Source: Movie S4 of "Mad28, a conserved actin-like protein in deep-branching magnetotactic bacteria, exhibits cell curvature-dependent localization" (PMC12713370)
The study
Magnetosomes are bacterial organelles that each hold a magnetic crystal. Some magnetotactic bacteria, including Solidesulfovibrio magneticus RS-1, encode two actin-like proteins, MamK and Mad28. The authors examine where Mad28 is found in cells and whether its role in magnetosome positioning overlaps with that of MamK.

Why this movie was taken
It is part of a complementation test in live cells of another species, the spiral-shaped Magnetospirillum magneticum AMB-1. Its own mamK gene is deleted, and Mad28 from RS-1 is expressed from a plasmid together with MamC-GFP, which labels magnetosomes (green). GFP fluorescence is overlaid on bright-field images (grey). This is a single low-magnification field with several cells, imaged by a TIRF-based microscope with inclined (HILO) illumination. Images were taken every minute; the printed clock (h:min:s) runs from 00:00:00 to 01:00:00. The length of the red scale bar is not stated. A companion movie shows mamK-deleted cells expressing RS-1 MamK.

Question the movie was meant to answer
How do the magnetosome signals behave over one hour in mamK-deleted cells that express RS-1 Mad28?

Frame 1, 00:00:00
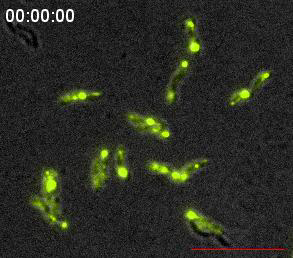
These are live, spiral-shaped AMB-1 cells whose magnetosomes, pockets of the inner membrane that each hold a magnetite crystal, are marked by the magnetosome membrane protein MamC-GFP. In wild-type AMB-1, other work shows magnetosomes held in a static chain along the cell's long axis by MamK filaments, which lets the cell act as a compass needle. Without MamK, about 70% of cells contain moving, scattered magnetosomes; small foci roam, while large bright ones stay put or move slowly (PMC5550748). Here mamK is gone and RS-1 Mad28 is supplied instead, so the small foci will be the more telling test of whether this other actin-like protein can hold the organelles.

At the start, most cells concentrate MamC-GFP in one to a few compact foci of very unequal brightness, rather than in one long midcell line. Some foci lie near a cell end, others well inside the cell, and a few cells have neighbouring foci in a row along their axis. The brightest probably combine several magnetosomes too close to resolve, although MamC-GFP aggregates could look similar. Fainter, speckled signal along the cell bodies may be small or out-of-focus magnetosomes, or protein not yet in magnetosomes. One cell at the edge of the field shows no detectable GFP, and a dark body lying along the cell nearest the scale bar is probably a second, through low expression or plasmid loss. A single frame cannot show whether Mad28 anchors these foci; their movement will.

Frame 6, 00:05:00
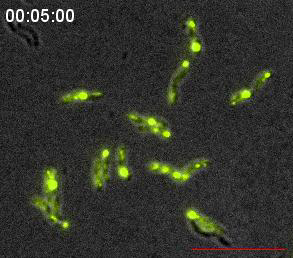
The cells hold their main magnetosome clusters in place over these five minutes: the brightest MamC-GFP foci keep their positions relative to the cell ends and to each other, including the row of foci in the bent pair of cells. The small shift shared by all cells is stage drift. Freely diffusing protein would mix through a bacterium this size within seconds, so these foci must be tethered, or too large or confined to wander. Mad28 anchoring would fit, but so would passive crowding or inert MamC-GFP aggregates.

The weaker signal is less settled. The speckles in the broad cell beside the short one rearrange from minute to minute, and the dim focus at the far end of the long curved cell becomes more diffuse. A small spot toward the outer tip of the bent pair, weakly present from the start, sits nearer its steady inner neighbour by five minutes. Small mobile magnetosomes could explain this, as could slight changes in focus; five minutes is too short to decide.

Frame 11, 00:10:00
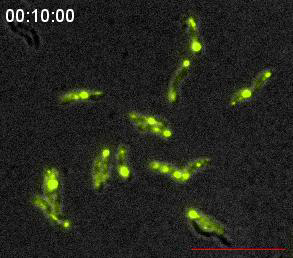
The cells still hold their large magnetosome clusters in place after ten minutes: the bright MamC-GFP foci in the bent pair, the short cell and the chain of two curved cells keep their spacing, and none splits, merges or travels along its cell. In AMB-1, other work shows MamK filaments exchanging subunits over minutes, so a dynamic Mad28 scaffold could also hold organelles steady. Mad28 is unlabelled here, though, and large clusters or aggregates might stay put without it.

The weak signal keeps fluctuating without net direction. The restless spot in the outer arm of the bent pair is back near the tip at seven minutes and weak again by ten, while its inner neighbour stays fixed and bright. The dim focus at the far end of the long curved cell is compact again. In the short cell, the diffuse signal opposite its bright focus tightens into a small spot, and speckles in its broad neighbour still shift. Small magnetosomes jiggling locally or moving through the focal plane would explain this.

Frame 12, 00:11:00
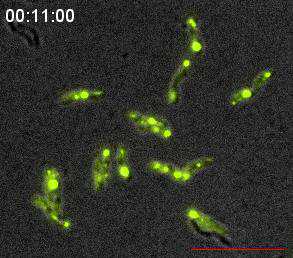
The cells keep their main magnetosome clusters fixed for another minute: the bright MamC-GFP foci in the bent pair, the short cell and the curved chain hold their spacing, so whatever retains them still works.

Only the weaker signal rearranges. In the broad cell beside the short one, diffuse speckles resolve into two roughly parallel tracks with a darker gap and a brighter spot low on one track. Small magnetosomes attached to the inner membrane could lie along opposite sides of one cell, but the tracks could equally be two cells side by side, so my earlier "broad cell" may be wrong. Weak signals in the other cells do not change in step, so a focus shift shared by the field is unlikely to be the cause, although a small magnetosome can still leave the focal plane by itself. Directed transport or filament-like alignment by Mad28 cannot be inferred from this one-minute change.

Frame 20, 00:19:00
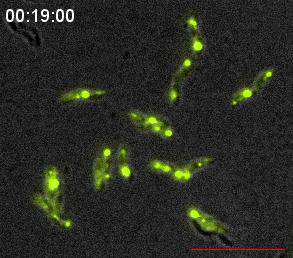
The cells still keep their main magnetosome clusters almost in place after nineteen minutes. The bright MamC-GFP foci in the short cell and the curved chain hold their spacing, and none splits, fuses or moves to a pole; only in the bent pair has the gap between the free-end foci and the middle foci opened slightly, by roughly 7%. Retention therefore outlasts the minutes over which actin-like filaments typically exchange subunits in other work. That fits a Mad28 scaffold that is stable or continually renewed, but also large clusters or aggregates that cannot move through the crowded cytoplasm.

The smaller signals still fluctuate locally. In the two-track cell or cell pair beside the short cell, a small spot low down brightens, blurs and shifts slightly, yet stays in the same region, which suggests a confined magnetosome rather than one being transported. The faint spot near the outer tip of the bent pair briefly returns and weakens again. In the cell nearest the scale bar, a second small spot emerges from diffuse signal behind its bright polar focus, but only at the latest time point, so focus could explain it.

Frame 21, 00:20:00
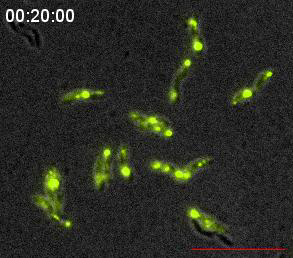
The cells keep their large magnetosome clusters where they were for another minute: the bright MamC-GFP foci in the bent pair, the short cell and the curved chain hold their spacing. This minute adds nothing to separate Mad28 anchoring from passive immobility.

The smaller signals again change without lasting direction. In the two-track cell or cell pair, the low spot is lost from its track while a diffuse patch strengthens at the same level on the other. A small magnetosome could have crossed within a single cell, but one leaving focus as another enters would look the same, so my reading of that spot as a confined magnetosome is less secure. In the cell nearest the scale bar, the second spot behind the polar focus is replaced by two compact spots farther into the cell. Magnetosomes diffusing along the cell could do this within a minute, though the spots carry no identity from one frame to the next. The faint spot in the outer arm of the bent pair is visible again, this time nearer its inner neighbour than the tip.

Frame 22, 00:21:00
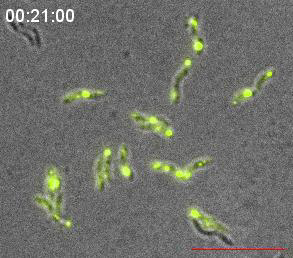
The cells hold their large magnetosome clusters in place through this minute too: the MamC-GFP foci in the bent pair, the short cell and the two curved cells keep their spacing. The bright-field layer is much brighter here, so the apparent weakening of faint GFP cannot be read as magnetosome loss or dispersal.

The clearer outlines help with anatomy. The two tracks beside the short cell now look like two slender, slightly offset bodies, most likely separate cells lying side by side. If so, my suggestion that a magnetosome crossed from one track to the other is probably wrong, and each cell's weak signal must be followed separately. One of them has a small low spot again, while the diffuse patch in its neighbour has weakened. Returning to the same region fits a confined magnetosome flickering through focus better than transport, and gives no sign of directed movement along Mad28.

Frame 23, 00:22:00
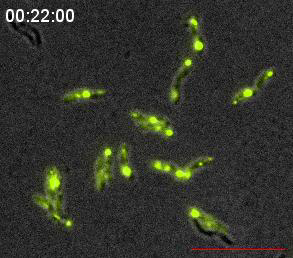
The cells keep their large magnetosome clusters in place for another minute: MamC-GFP foci in the bent pair, the short cell and the two curved cells hold their spacing. With the bright-field layer dark again, faint GFP along the cell bodies is as clear as before, which supports reading the apparent dimming a minute ago as contrast and not dispersal.

The weak signals keep flickering locally. The spot at the outer tip of the bent pair is distinct again in its usual place. In the two slender bodies beside the short cell, the low spot blurs into diffuse signal and the gap between them is less clear, as expected once the brighter outlines are gone. Repeated return to one site suggests confinement, but cannot show whether Mad28 or simple crowding provides it.

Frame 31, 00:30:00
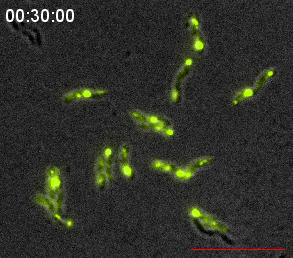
The cells have now kept their large magnetosome clusters close to their original sites for half an hour; none splits, fuses or travels along its cell. This alone does not show that Mad28 is working, because in AMB-1 lacking MamK it is mainly the small foci that roam while large bright ones stay or move slowly (PMC5550748). Spacing is not perfectly fixed: the end and middle clusters of the bent pair are about 7% farther apart than at the start, and foci near opposite ends of two other cells have separated by 3 to 4%. Slow growth could carry clusters apart in this way, as could slight straightening of the cells; no cell divides.

The small signals are the more mobile ones. In the cell nearest the scale bar, compact spots appear at changing places behind the polar cluster, two at 27 and 28 minutes about a quarter of a cell length apart, then only the outer one. In the bent pair, one arm keeps a steady inner spot while its restless outer neighbour appears either near the tip or about halfway to the inner spot. In the upper cell of the crossed group, a small spot that has sat beyond the bright cluster since the start dims and sharpens again in the same place. Some small magnetosomes are therefore confined while others seem free to roam.

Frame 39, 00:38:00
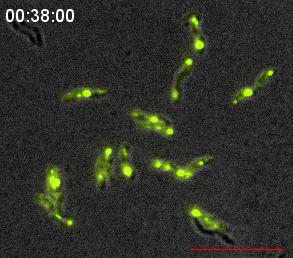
The cells keep their large magnetosome clusters near the same sites through 38 minutes: none fuses or travels along its cell, although the end and middle clusters of the bent pair go on separating slowly. Retention persists without telling us whether Mad28 or sheer cluster size provides it.

Smaller magnetosome signals settle in some cells and roam in others. In one slender body beside the short cell, MamC-GFP tightens into a compact spot near the lower end. The spot lasts about four minutes and sits slightly farther from that end than the earlier diffuse signal did. This could be a few magnetosomes drawing together or one coming into focus; so short a shift does not establish transport. In the bent pair, the restless outer spot is distinct at 32 minutes and then fades, while its steady inner neighbour becomes brighter and more compact. In the cell nearest the scale bar, a spot brightens far behind the polar cluster at 34 minutes, spreads within a minute, and by 38 minutes two separate spots are visible again. Such minute-scale rearrangement is what small, weakly held magnetosomes would do, and the large clusters show none of it.

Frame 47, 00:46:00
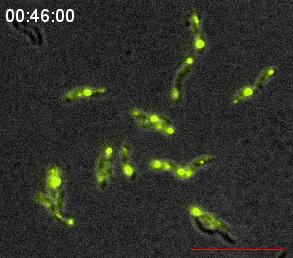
One magnetosome cluster now changes while the others stay as they were: between 42 and 46 minutes the focus at the free end of the bent pair, on the arm opposite the outer tip, grows larger and about 30% brighter. The rest of the pair continues its slow fading, so this is neither a field-wide brightness change nor signal passed on from the neighbouring focus. Magnetosomes may have joined the cluster from outside the focal plane, or the arm may have tilted to bring more of the cluster into the light sheet; new synthesis seems too slow. In other work on cells without MamK, foci sometimes brightened as they gathered magnetosomes (PMC5550748). At the free end of the curved chain, the polar cluster shows two lobes at 40 and 42 minutes, then looks single again.

In the middle of the bent pair, the two adjoining foci stay distinct. Magnetosomes carrying magnetite attract one another, so a Mad28 tether, or simply the envelope between two cells, probably holds them apart. Elsewhere small magnetosomes remain unsettled. In the slender body beside the short cell, the compact spot slips back toward the lower end by 41 minutes, then blurs and weakens, and a second spot flashes higher up at 39 minutes only. The bent pair's outer-tip spot reappears for a minute or two, and the two spots in the cell nearest the scale bar dissolve into diffuse signal, with a single spot showing now and then.

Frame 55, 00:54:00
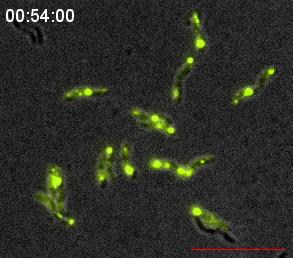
The cells still retain their large magnetosome clusters at 54 minutes, and the enlarged focus at the free end of the bent pair stays bright, so its gain was not a flicker. A lasting gain fits magnetosomes that joined and remained, or a cluster that stayed tilted into the light sheet. In the middle of the same pair, the two adjoining MamC-GFP foci change in relative sharpness but remain distinct, so whatever separates them, a Mad28 tether or a cell boundary, still does. At the free end of the curved chain, the polar cluster resolves in several frames from 48 minutes into two spots in a row along the cell. It probably always held several magnetosomes, now slightly farther apart or turned so that the row can be seen.

Small magnetosomes again gather and loosen. In the slender body beside the short cell, the diffuse low signal tightens into a compact spot by 51 minutes, doubles briefly at 53 minutes, and is compact again at 54 without leaving the lower end. This repeat of the earlier cycle favours confinement over transport there. Between the bright foci of the two adjoining cells above the bent pair, weak signal strengthens into a clearer patch from about 51 minutes, probably a few magnetosomes clustering or coming into focus. Neither change reveals whether Mad28 itself sets these limits.

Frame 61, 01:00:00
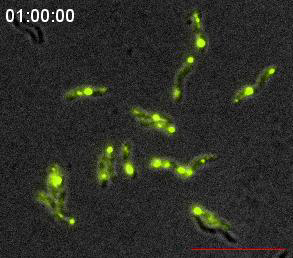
The cells end the hour with their large magnetosome clusters close to where they began: most have shifted by no more than about 6% of a cell length and none has fused or travelled along its cell. The end and middle clusters of the bent pair have separated by about 13% and foci near opposite ends of two other cells by 4 to 5%, perhaps through slow growth, since AMB-1 imaged in this way doubles in 6 to 10 hours (PMC5550748). The enlarged free-end focus of the bent pair remains bright, and the polar cluster of the curved chain still shows two spots. Bright clusters this steady would fit Mad28 anchoring, but large clusters also stay or move slowly without MamK. The unsettled small signals look more like the state described for cells lacking MamK than like a static wild-type chain. Any rescue by Mad28 therefore looks incomplete here, and it does not rebuild one long midcell chain.

Small magnetosomes keep some freedom to the end. In the slender body beside the short cell, the low spot stays compact from 54 minutes and shifts slightly inward around 57 minutes, another small excursion within its territory. In the solitary cell above the slender bodies, the spot that has sat beside the bright cluster all hour, dimmer at 52 to 54 minutes, brightens again. Weak speckles in the cell nearest the scale bar are still rearranging.

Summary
Magnetosomes act as a compass only if the cell holds them in place, and wild-type AMB-1 does this with dynamic MamK filaments. These cells lack MamK and carry RS-1 Mad28 instead, with MamC-GFP marking the magnetosomes. At 00:00 most cells hold one to a few compact foci, probably magnetosome clusters, of unequal size, at cell ends or along the body, not one long midcell line. Through 01:00 most large clusters shift by no more than about 6% of a cell length and none fuses or travels along its cell. Some slowly move apart: by about 13% between the end and middle of the bent pair and 4–5% in two other cells, perhaps through slow growth. Two clusters change. The free-end focus of the bent pair brightens by about 30% between 42 and 46 min and stays bright, and the polar cluster of the curved chain opens into two spots in several frames from 38 min. Small signals are unsettled all hour. Spots appear at changing places in the cell nearest the scale bar, one spot in the bent pair's outer arm alternates between two sites, and in one slender body signal near the lower end tightens at 34–41 min, loosens, and tightens again from about 51 min. At 21 min a brighter bright-field layer lowers GFP contrast only. No cell divides.

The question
In mamK-deleted cells expressing RS-1 Mad28, the movie shows two behaviours: bright clusters stay nearly fixed for the hour, while many small signals rearrange from minute to minute. Frames at 00:00, 28:00, 34:00, 46:00 and 01:00 show this best, in the bent pair, the cell nearest the scale bar and the slender bodies. The small changes are not shared between cells, so common focus drift does not explain them. Fixed bright clusters do not prove anchoring, because AMB-1 without MamK also shows roaming small foci and large foci that stay or move slowly (PMC5550748). In the companion field with RS-1 MamK, weak signals hold their pattern better, fluctuating about half as much at equal displayed brightness, although noise and display settings differ. In the companion close-ups, foci in two of three Mad28 cells move or rearrange within 14 min, while the three MamK cells stay static. Mad28 therefore seems to hold magnetosomes less completely than RS-1 MamK. A partial effect remains possible, since this movie has no Mad28-free cells and Mad28 is unlabelled.

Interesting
1. Bright clusters stay while weak signals move. Size alone could cause this: without MamK, the brightest foci diffused about five times more slowly than the dimmest (PMC5550748). I am sure of the contrast, but not of its cause. Track foci by intensity in cells with Mad28, empty plasmid or an ATPase-mutant Mad28, using focus stacks.

2. The free-end focus of the bent pair gains signal within about four minutes and keeps it, while the rest of the pair fades. Magnetosomes may have joined it, or the arm may have tilted into the light sheet. The gain is clear; the cause is open. Focus stacks each minute, or photoactivatable MamC, would tell.

3. Mad28 may lack partners in AMB-1. In RS-1 it places chains along the positive cell curvature, and in a two-hybrid test of RS-1 chain proteins its only partner apart from itself was Mad25 (PMC12748827), which AMB-1 probably lacks. Mad28 proteins from other bacteria partly rescued mamK mutants of a related species (PMC10653835). This is a guess from other work. Test Mad28 with and without Mad25, and label Mad28 to see whether it forms filaments beside the clusters.

